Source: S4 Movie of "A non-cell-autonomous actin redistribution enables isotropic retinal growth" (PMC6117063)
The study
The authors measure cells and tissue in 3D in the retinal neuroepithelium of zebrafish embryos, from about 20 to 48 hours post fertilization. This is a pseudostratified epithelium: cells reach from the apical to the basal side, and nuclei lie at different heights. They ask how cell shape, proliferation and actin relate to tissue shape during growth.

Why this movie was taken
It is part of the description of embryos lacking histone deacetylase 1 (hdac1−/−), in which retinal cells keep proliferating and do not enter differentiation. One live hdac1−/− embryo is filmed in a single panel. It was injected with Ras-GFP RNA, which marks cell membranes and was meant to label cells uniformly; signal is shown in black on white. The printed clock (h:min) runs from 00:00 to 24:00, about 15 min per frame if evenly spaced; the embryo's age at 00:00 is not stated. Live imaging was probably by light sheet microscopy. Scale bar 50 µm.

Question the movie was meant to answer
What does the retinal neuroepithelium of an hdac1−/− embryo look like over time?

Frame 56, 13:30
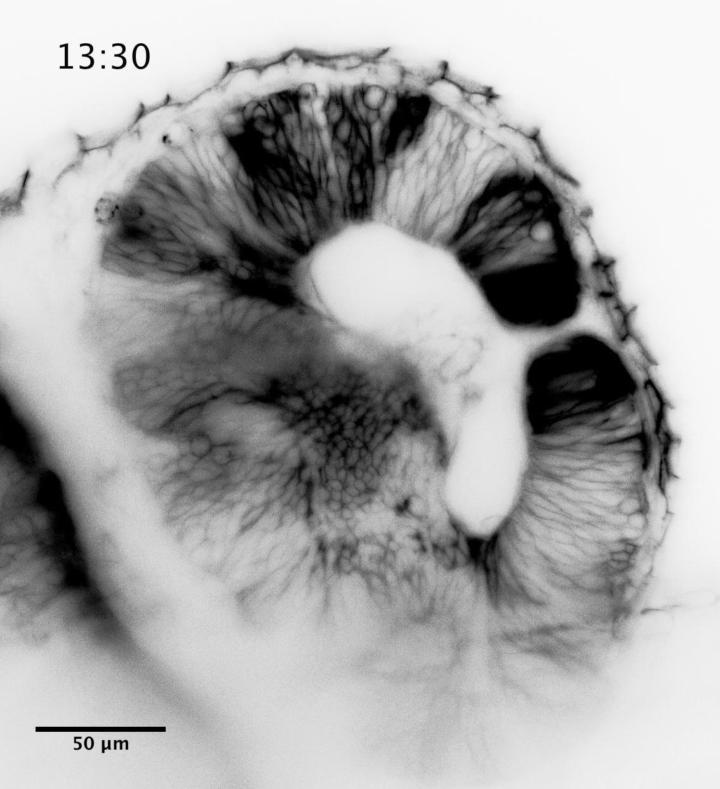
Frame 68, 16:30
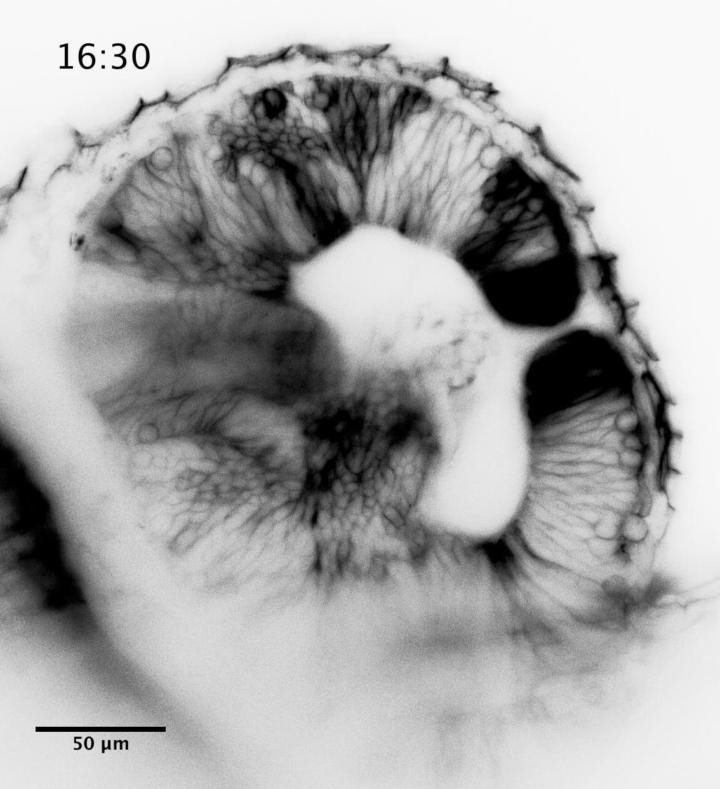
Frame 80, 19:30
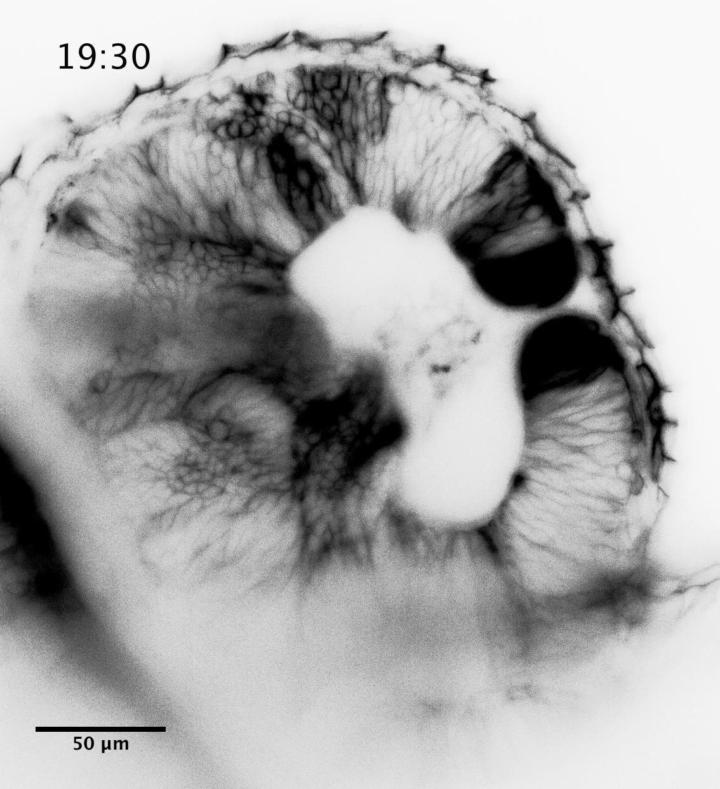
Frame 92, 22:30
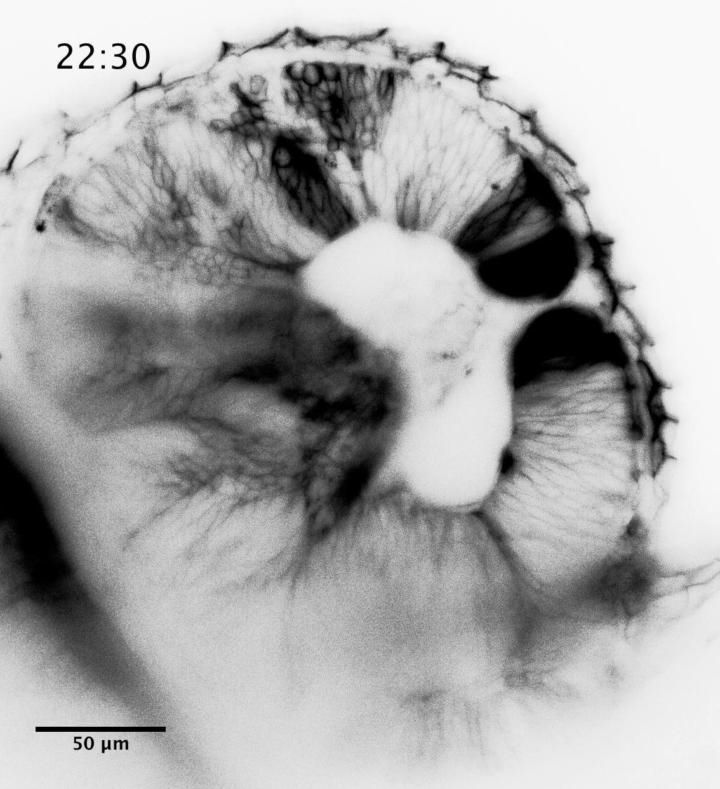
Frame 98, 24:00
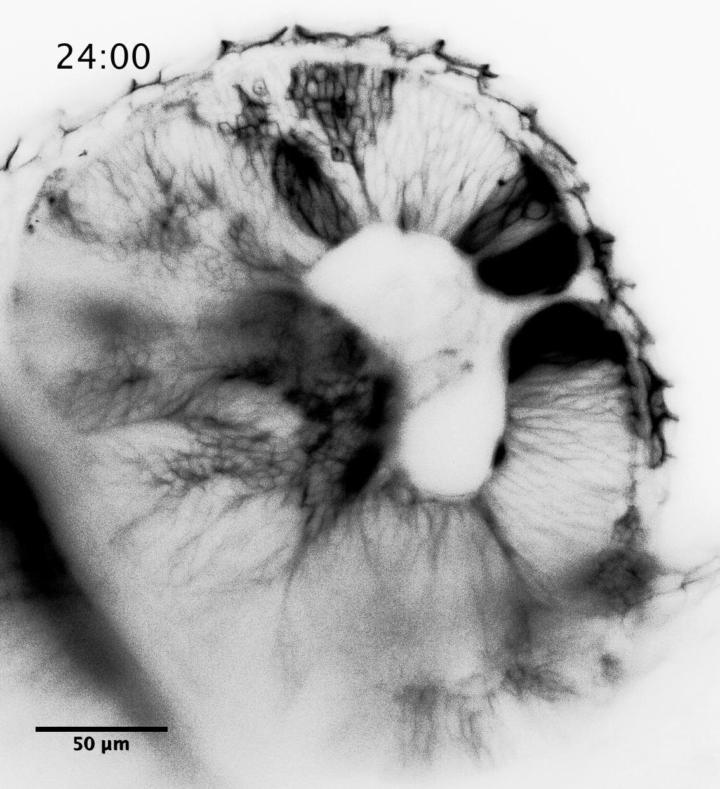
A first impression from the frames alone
A full-height sector of progenitors splits into a ragged apical group and a basal spindle-shaped nest as the apical surface opens. Frames: around 13:00 a strongly labelled sector spans the wall from apical to basal side. From 15:00 its cells bow apart. Its apical half then shows polygonal profiles, and by 20:30 to 24:00 a ragged apical group stands in a pale gap, while a compact spindle-shaped nest stays in the basal half. Flanking sectors remain radial and the epidermis hardly moves. Knowledge: a smooth fold should keep each progenitor attached at both surfaces. Inference: the sector may be tearing or shedding cells apically while other cells stay anchored basally. That would be a failure of apical attachment, not only a bend. An oblique cut through a fold could look similar.

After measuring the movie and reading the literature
Apparent tissue split is probably a sinking fold
In one fish embryo lacking the gene hdac1, a strongly labelled strip of the growing retina comes to look like a ragged outer clump and an inner nest; this is most likely one of the folds the authors already report, seen in a single slice, although a tear has not been ruled out and the small outer clump shrinks for an unknown reason.

What would decide the matter cannot be run on this file: a reslice at right angles, a junction marker, or tracing single cells. Whether the inner cells still reach an apical surface is untested, and everything below concerns one sector in one embryo.

Retinal progenitors of this mutant keep dividing without growing taller, and the authors report that the sheet folds. The first reader saw a full-height sector separate into a ragged apical group and a basal nest, and proposed tearing.

The picture is there. A dark sector spans the wall until about frame 58, its apical part turns polygonal, and later two dark groups stand apart. They are still joined at frames 76-80 and separate in 8 of 12 sampled frames after that point or near it. Drift does not cause it.

Is the nest the basal half of the old sector? The answer is mixed. The basal half pales by frame 64 and a dark patch then appears at the basal corner. Of 49 nest points tracked back, 82% lie on dark tissue at frame 82 but only 47% at frame 64, while a control sector shows no such fall. About half may therefore be other tissue, and about half may be the old sector. My earlier claim that it was mostly new tissue was too strong.

A fold remains the best reading, at about 70%. The nest rests on the basal cavity, is 42-47 µm long against about 61 µm for the neighbouring wall, and has its tip 27-29 µm below the neighbouring outer edge. One cell rounds up in the tip for three frames, and about four pale rounded cells lie nearby, as expected if the tip is a sunken apical surface; but no division was followed, and some rounded outlines lie deeper. Pale cells occupy the flanking strips. Fixed mutants show apical clefts with mitoses along them, mutants at about 60 hpf fold unless proliferation is blocked, and the authors' model draws a cleft. Against a simple fold stand the short nest, the joined-then-separate dark areas and a pale outer pocket that may be empty. Tearing keeps about 15%.

One residue is left. The ragged group halves in dark area over 5 h while the nest keeps its brightness. Death, shedding, movement out of the plane and light damage are all open. Dying cells are reported in hdac1 retinas at 3 dpf. The other mutant filmed shows only a shallow notch and the control nothing similar.

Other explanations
1. Tearing or apical detachment with the basal part left anchored, about 15%. For: joined then separate dark areas, about half of nest points trace to dark tissue, ragged edges, a possibly empty pocket. Against: pale cells in the flanking strips, rounded cells at the nest tip.
2. Tilt or sliding of tissue through the plane without a fold, about 15%. For: half of nest points trace to non-dark tissue. Against: skin and flanks stay registered.
Separate question, why the ragged group shrinks: (a) cell death or shedding, about 30%: a margin profile recurs in frames 74-98 (about 6 h) and dark-spotted bodies appear in 88-98; no death marker, and template match alone does not prove it is one cell; (b) movement out of plane, about 55%; (c) light damage, about 15%, not testable.

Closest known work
PMC6117063 (source; opened): same mutant and movie, apical and basal folds with junctions kept. Left as new: only the course of one sector and the shrinking clump, in one embryo.
PMC8553407 (opened at passages): dying cells scattered through hdac1 mutant retinas at 3 dpf; later, fixed, not tied to folds.
PMC6957215 (opened at passages): simulated buckling of the apical surface and cited apical detachment on crowding; not hdac1 or retina.
PMC6262788 (abstract only): normal basal fold at the midbrain-hindbrain boundary.
Stadler 2005 and Yamaguchi 2005 seen only as citations, not opened.

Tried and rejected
Withdrawn: that the nest is mostly newly arrived tissue (back-tracking is half and half); that it spans the full wall (about three quarters); sinking of 20 µm (27-29 µm).
Frame-to-frame matching does not single out the sector: its middle scores 0.52-0.58 up to frame 66, but also before the split, and radial tissue elsewhere scores 0.61-0.70. Not used as evidence.
Drift and splices: jumps at 2, 3, 11 and 74 do not start the change. Bleaching excluded for the ragged group. A check stretch clipped the tissue; redone in checks.

